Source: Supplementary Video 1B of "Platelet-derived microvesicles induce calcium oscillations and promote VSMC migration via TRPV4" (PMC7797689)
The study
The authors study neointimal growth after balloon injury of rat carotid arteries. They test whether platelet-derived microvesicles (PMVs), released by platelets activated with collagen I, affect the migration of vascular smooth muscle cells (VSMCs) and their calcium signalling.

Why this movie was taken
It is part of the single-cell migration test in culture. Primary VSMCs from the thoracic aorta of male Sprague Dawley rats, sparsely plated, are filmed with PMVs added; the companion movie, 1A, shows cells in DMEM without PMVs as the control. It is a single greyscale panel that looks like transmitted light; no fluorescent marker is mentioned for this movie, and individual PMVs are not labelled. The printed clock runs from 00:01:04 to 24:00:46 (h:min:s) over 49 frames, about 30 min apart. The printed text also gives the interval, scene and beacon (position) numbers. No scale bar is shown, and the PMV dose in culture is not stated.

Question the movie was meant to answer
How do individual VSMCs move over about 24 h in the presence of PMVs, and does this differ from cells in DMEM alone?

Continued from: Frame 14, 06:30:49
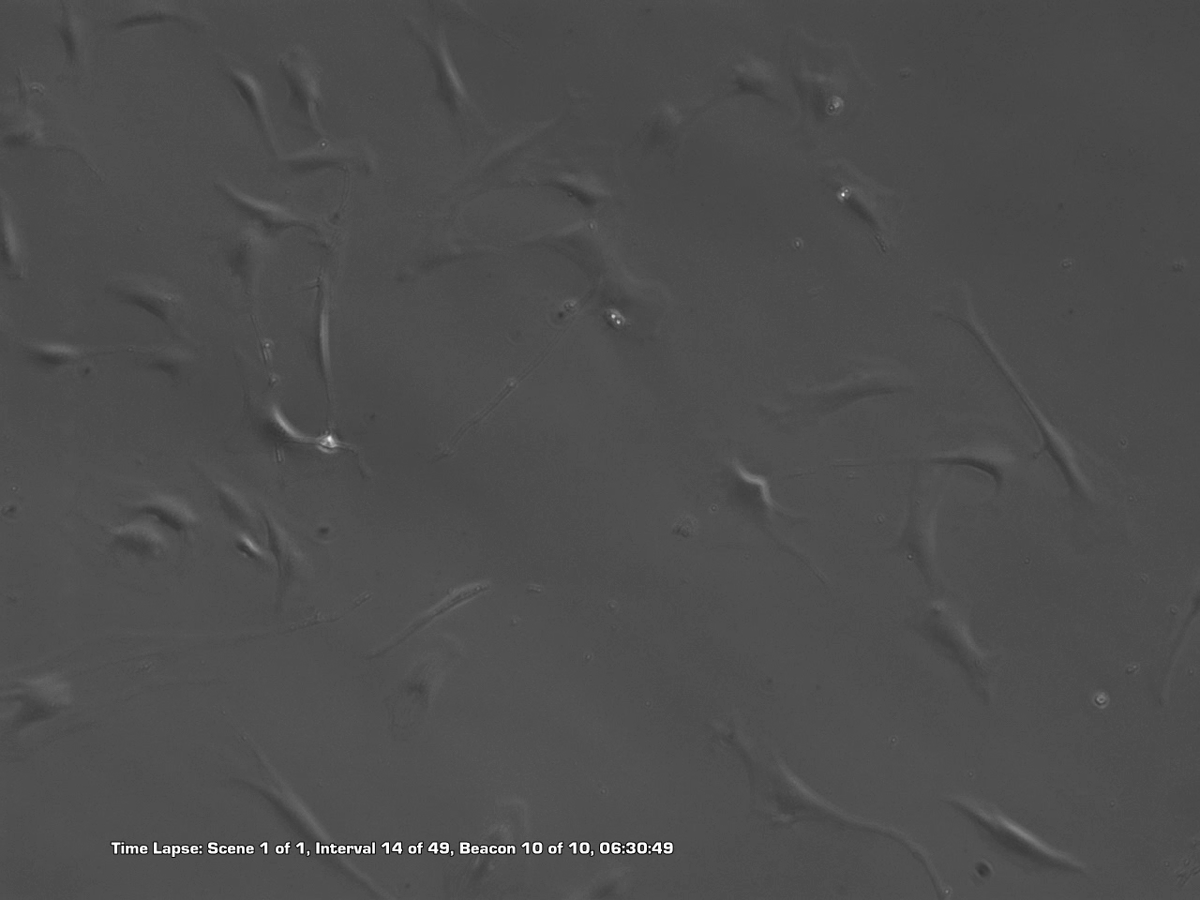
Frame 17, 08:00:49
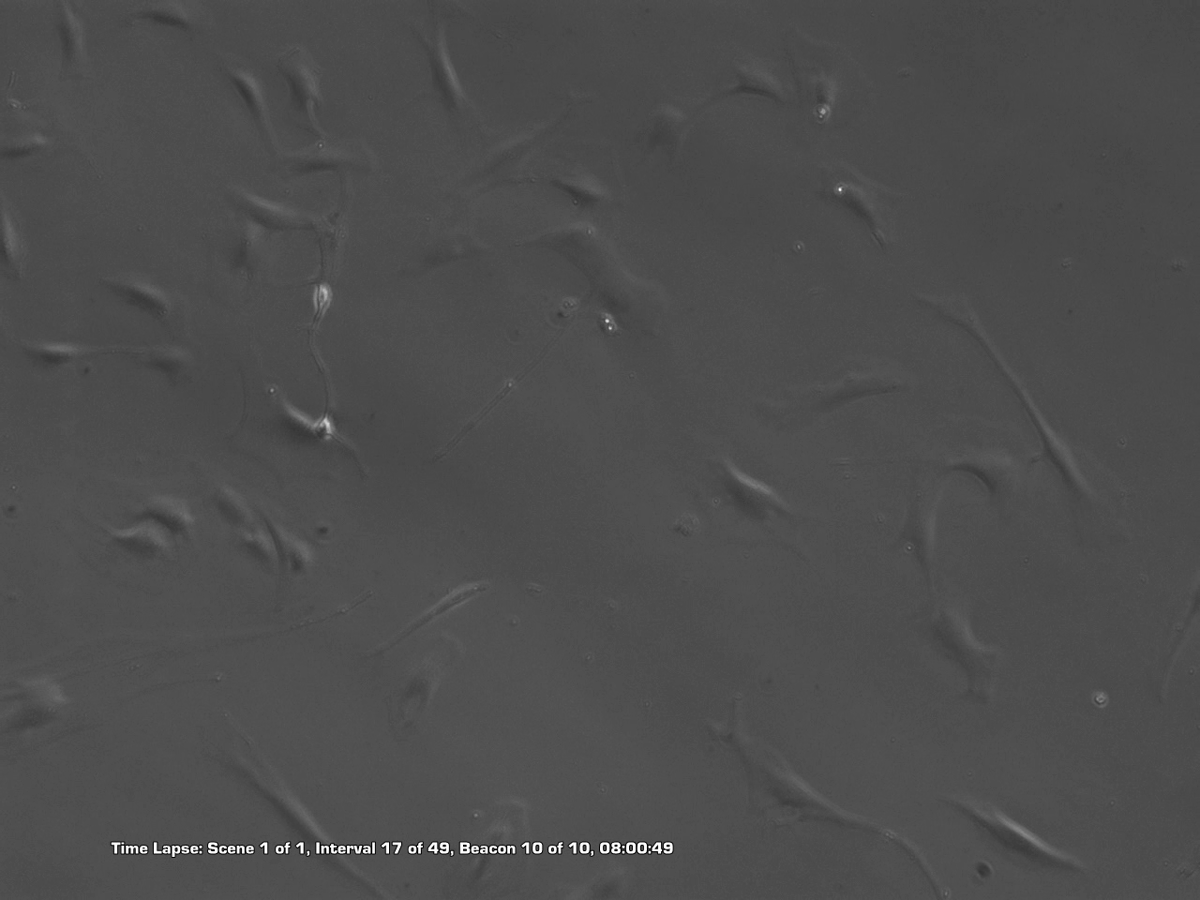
The spindle VSMC that neighboured the first division is now gathering itself up. It was still long and straight at 07:00, but within an hour its body drew into a compact, refractile teardrop farther up its path, leaving a thin process to the peak below. Because this continues the body's earlier slide in the same direction, body translocation and rear retraction fit best; adhesion loss before mitosis, as in the first cell, remains possible. The process has gone wavy, so it carries little tension, yet the peak stays compact, which weakens my idea that the spindle's pull was holding it.

The beaded thread between the daughters has faded, leaving one bead at the lower daughter's tip, possibly a midbody remnant. Their bridge has probably been severed.

Right of centre, the tailed VSMC has flattened and its tail has faded, further evidence against mitosis. Most of the arced neighbour's long fine process toward it has also gone. Most other cells have hardly travelled.

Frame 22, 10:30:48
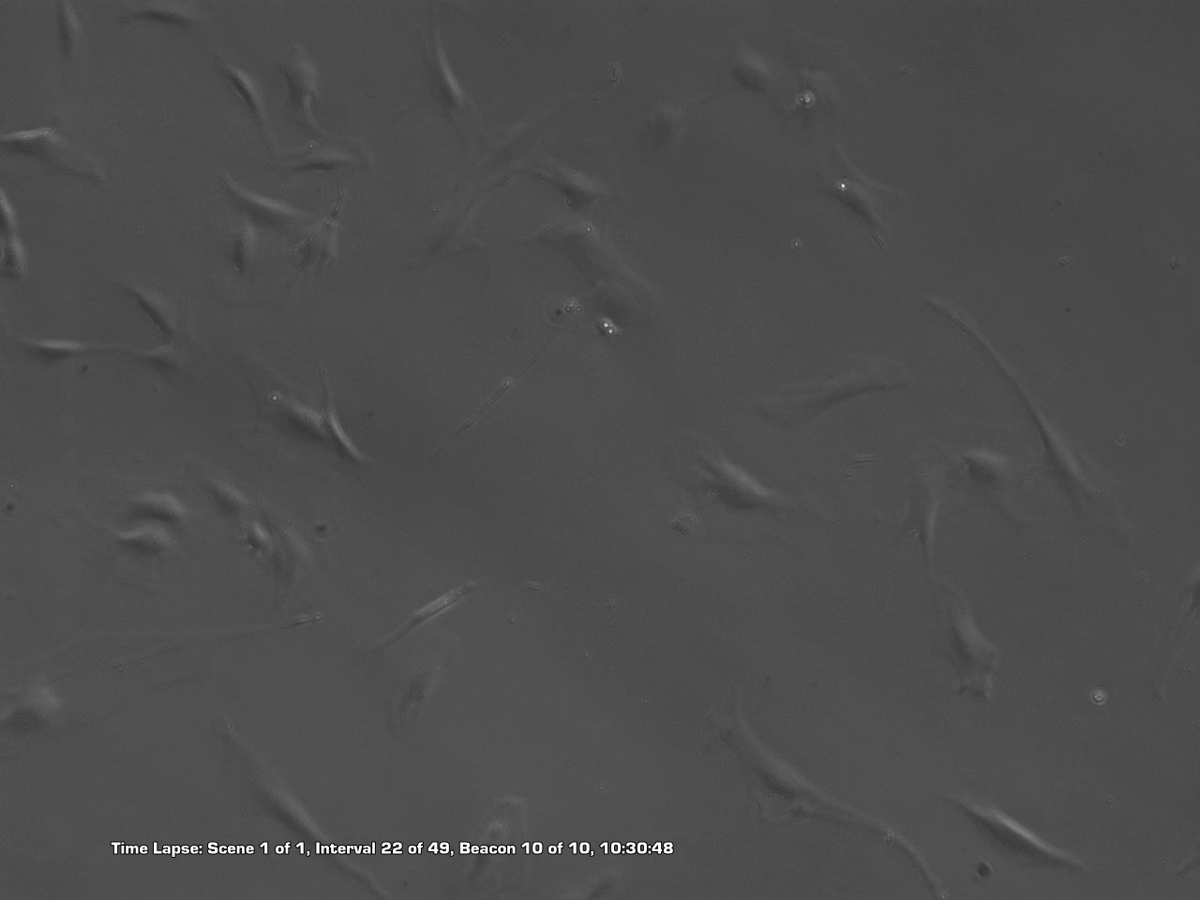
The spindle VSMC has re-formed adhesions without visibly dividing, so its rounding now looks like retraction during travel. It rounded into a compact sphere by 08:30, yet by 09:00 the sphere had gone and a thin strand ran between the cells above and the peak below. The strand then parted. The body was carried farther up its path and by 10:30 had broadened into a fingered, fan-like margin against the cells above, probably spreading driven by actin polymerization. The strand's lower stump stayed with the peak cell, so some of that process may have been this cell's own. The peak flattened into a slender spindle by 09:00, suggesting its tension had eased. Beside the fan, the upper daughter of the first division has put out a very thin lamella whose faint edge shows by 10:30.

At the left edge, another VSMC went from a flat spindle at 08:30 to a refractile oblong body at 09:00, then formed two lobes by 10:00; two elongating parts remain. This is probably a second division, though the field edge cuts it off.

Right of centre, the arced VSMC has drawn into a compact body. Most others still barely travel, and nothing here isolates a PMV effect.

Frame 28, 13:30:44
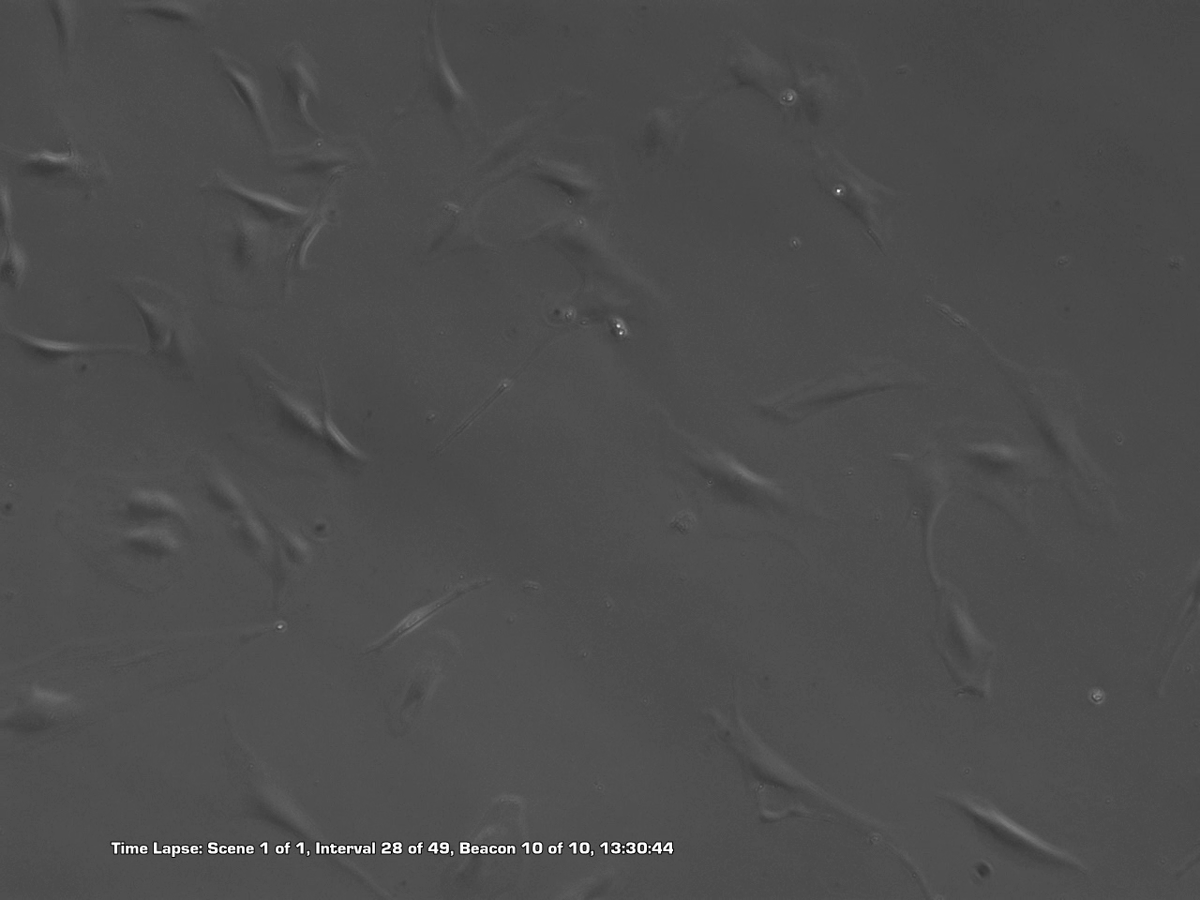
The fan-shaped VSMC has switched from broad spreading to a polarized spindle. Its fingered margin narrowed over about 1.5 h, leaving a slim, curved, refractile body by 12:00 that stays in contact with the cells above and keeps its shape to 13:30. Some protrusions were probably reinforced by adhesions while the rest withdrew, and its body has hardly moved in this interval, a pause in its travel. Beside it, the upper daughter of the first division stays spread over a thin, rounded lamella several times wider than its central body.

Below it, a slender cell has broadened into a triangle with a thin lamella, still touching its elongated neighbour. On the right, the long VSMC has lost its refractile edges and widened, as expected of flattening. The compact arced VSMC nearby has stretched out again, so its gathering was temporary.

The bead at the lower daughter's tip, my possible midbody remnant, has shrunk to a faint speck after 12:00; release, uptake or movement out of focus could explain that. Most cells still cycle between spreading and contraction with little net travel, and without the DMEM control that cannot be attributed to PMVs.

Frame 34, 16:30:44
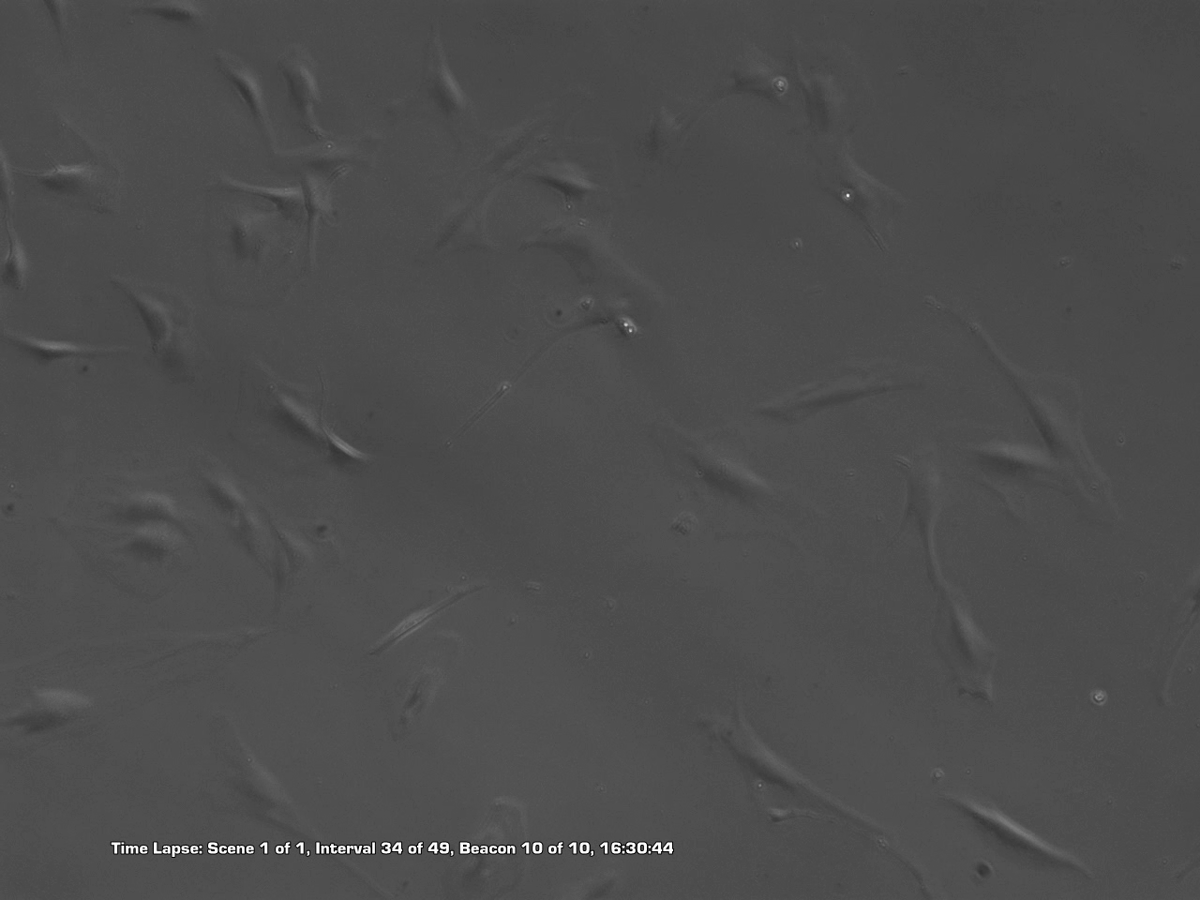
The VSMCs keep trading one contact for another, and a few make real moves. The fan-shaped cell did not hold its polarized spindle: from about 15:00 its curved, refractile body flattened and straightened, and by 16:30 its body and broad upper end had moved up against its neighbours, trailing a thin tail. This points to renewed adhesion, actin-driven spreading and forward traction, so the cell has resumed travel along its earlier heading. The triangular cell below has become a smoother arc, and its elongated neighbour's process has drawn back or thinned, opening a gap between them.

At upper left, a VSMC has shifted its body away from the left edge over a broad thin lamella, while its rear arm has been drawn out into a thin tail that still reaches the edge. This is crawling with the rear not yet released. On the right, the arced cell has lengthened until it meets the long VSMC, whose margin is broad and thin. Several cells elsewhere look less refractile, probably flatter, though slight defocus could contribute. Displacements in this interval remain shorter than a cell length, with no shared heading.

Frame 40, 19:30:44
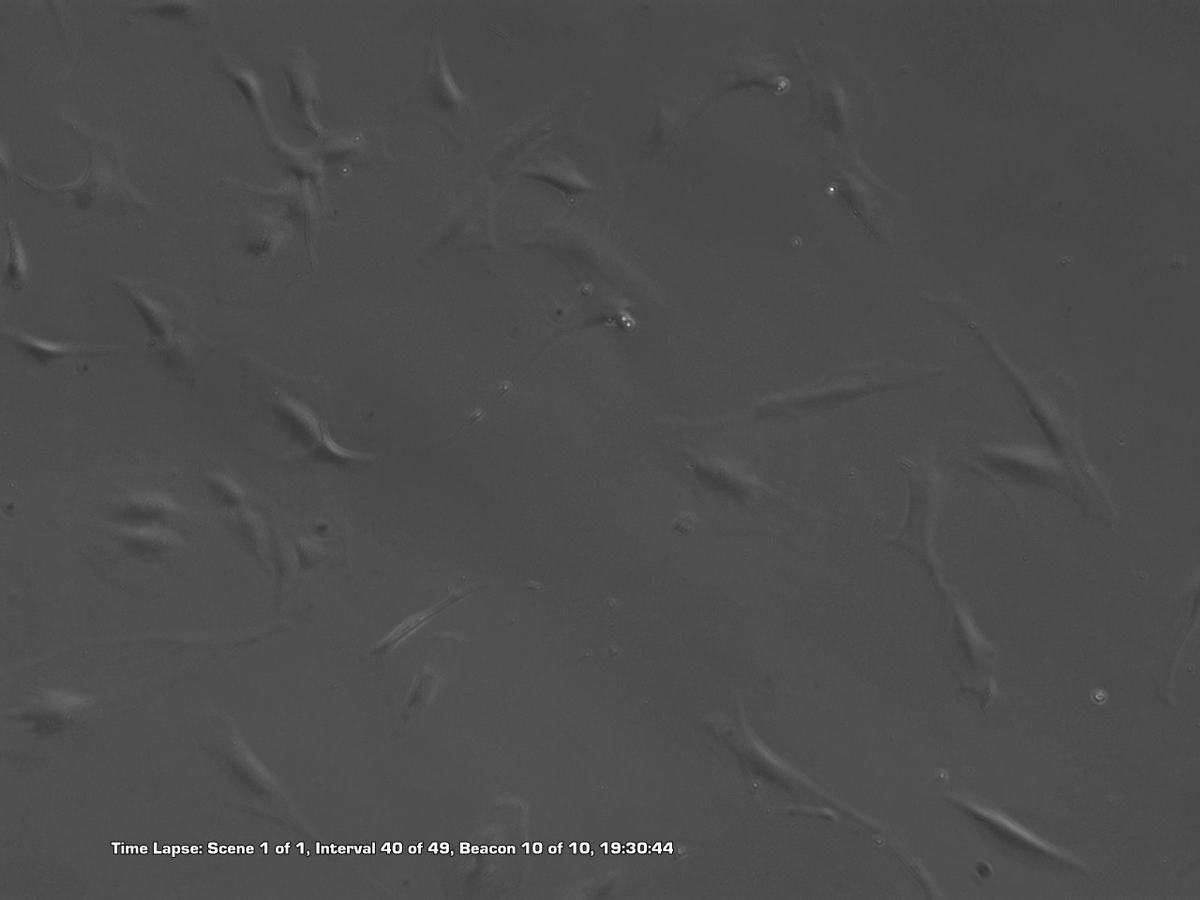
The fan-shaped VSMC is migrating into the cluster above it. Since 16:30 its wedge-shaped body has moved up between its neighbours, its tail and a refractile side arm have thinned, and it now forms the link in a nearly continuous chain. The neighbour that lay across its path has slid aside along that chain, so these cells probably exchange places as contacts are made and released.

The upper-left cell has carried its compact body a short way over its lamella and then flattened, from about 18:00, into a thin, several-armed shape. Adhesions probably formed faster than myosin could gather the body. The long curved process behind it is most likely its own stretched tail, since the rear arm has stayed continuous with it while the body moved off. At the left edge, the upper of the two probable daughters has withdrawn from view.

Near the centre, the far part of a long fine process has thinned and bunched into a second refractile bead, while a faint strand still joins the beads to the cell, consistent with partial tail retraction. To its right, a spindle VSMC has grown longer at both ends with its body in place, so protrusion alone does not produce migration. The right-hand pair remains in contact.

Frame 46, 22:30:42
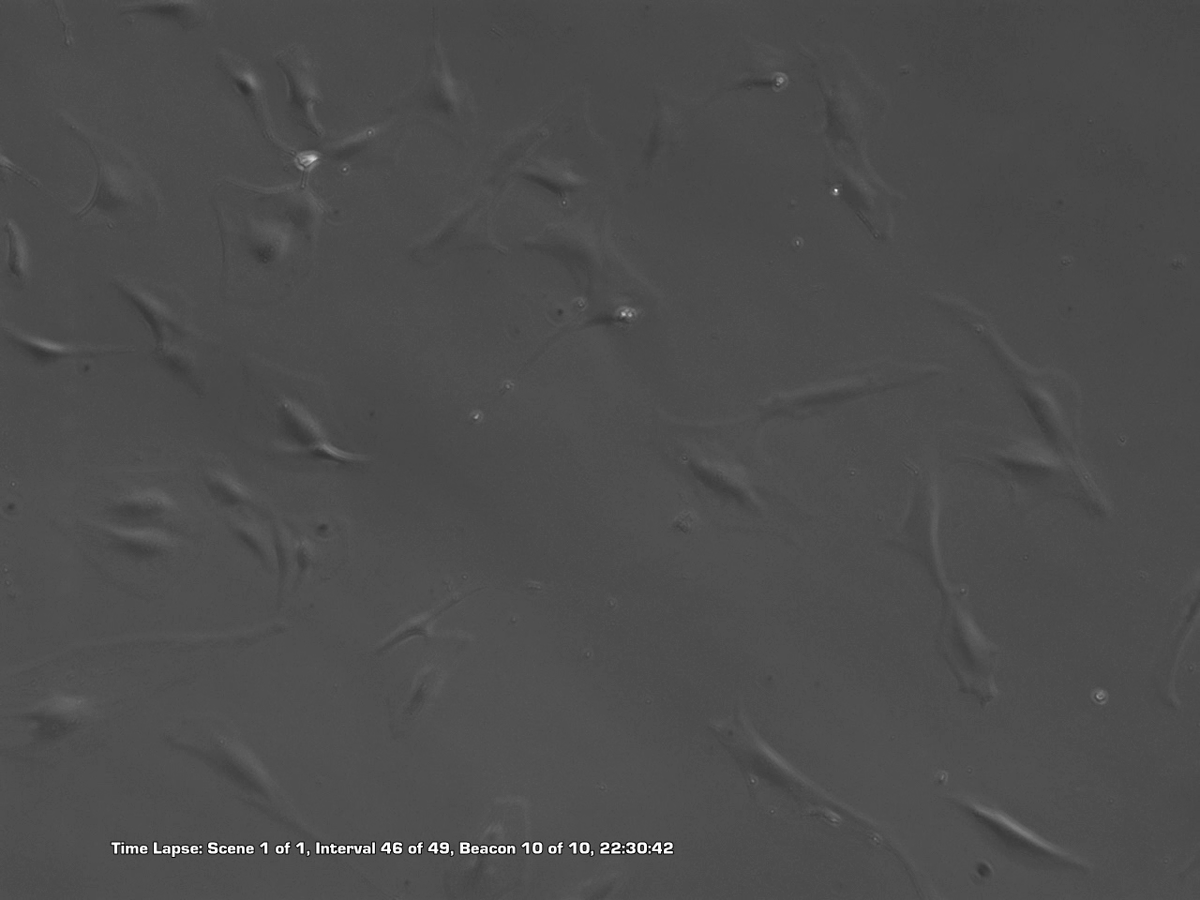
The fan-shaped VSMC, now the junction of the chain in the upper-left cluster, is rapidly losing its spread form. Its body had settled there by about 20:00 and changed little until 21:00; it then thickened by 21:30 and became a small, highly refractile knot by 22:00, while thin strands still tethered it to its neighbours. If its identity has been followed correctly, this is the second collapse of the cell that rounded at 08:30. Adhesion loss under cortical actomyosin tension probably drives it. Mitotic entry, retraction and early death all remain possible: its uneven outline is not yet a clean sphere, and no furrow is visible.

The cell below it, the upper daughter of the first division, keeps the broad, thin lamella it already had, with one side margin now sharper. The several-armed cell to its left has moved on and widened behind a curved margin; its link to the left-edge cells thinned to a faint thread from 20:30 and has gone by 22:30, as expected when a stretched attachment lets go.

Near the centre, the faint strand still joins the cell to its two beads. Most other bodies have barely moved.

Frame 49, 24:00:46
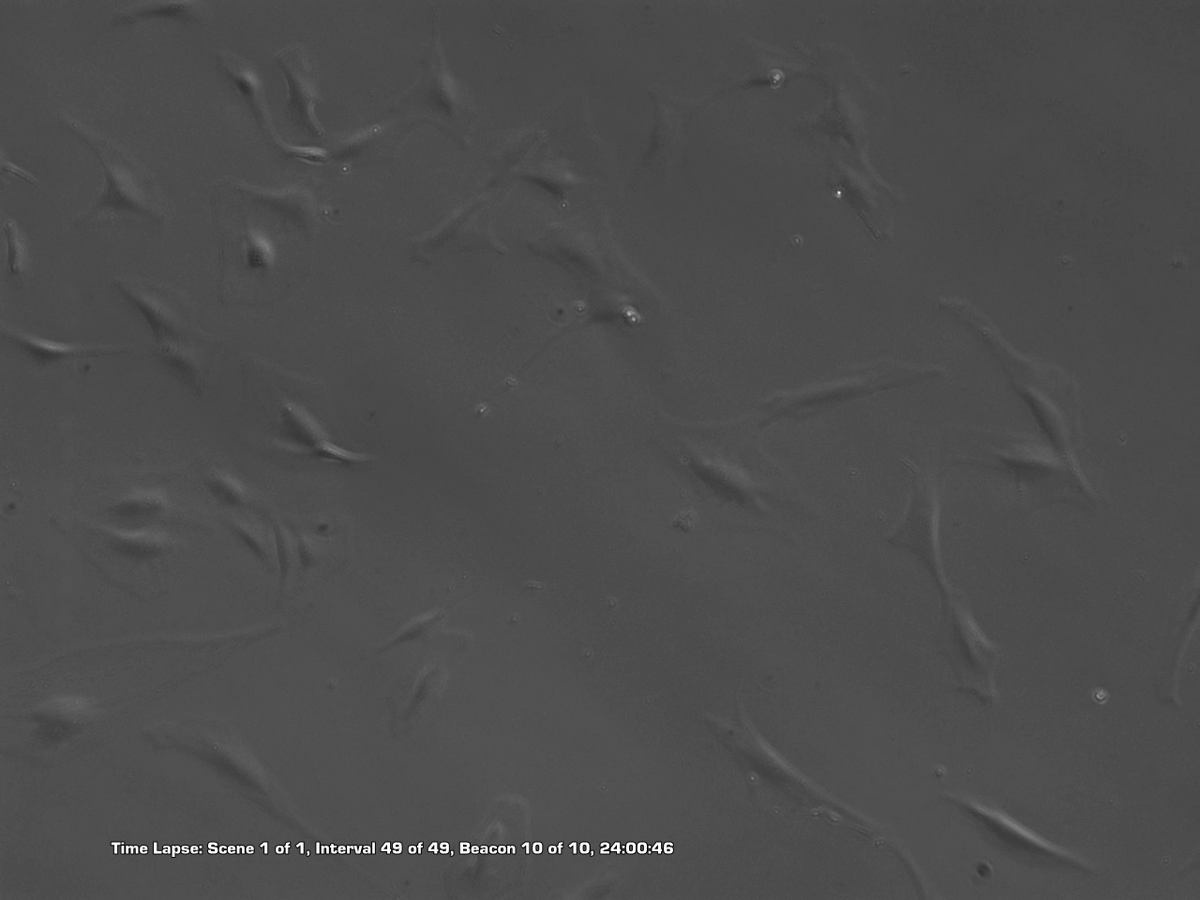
The knotted VSMC has re-spread without dividing, so mitotic entry and early death now look unlikely, and its collapse was probably a temporary retraction, like its first one. By 23:00 it had dimmed and drawn into a three-pointed shape along its tethers; by 23:30 it was thinner and concave, and by 24:00 it was a slender body in line with the chain. Its strand to the cell below thinned and was lost in the last half hour. The body probably straightened because only the tensions from its other contacts remained.

Below it, the broad VSMC's central body has become compact and thicker while its thin lamella stays out, suggesting early contraction with the periphery still anchored. The several-armed cell to its left has also gathered into a sharper triangle.

Over 24 h, most VSMCs reshaped and exchanged contacts without a shared heading or much net travel. The re-spread cell is the clear exception: if followed correctly from the first division's spindle neighbour, its body moved well over one of its initial lengths. Whether PMVs altered migration needs tracked paths compared with the DMEM control.

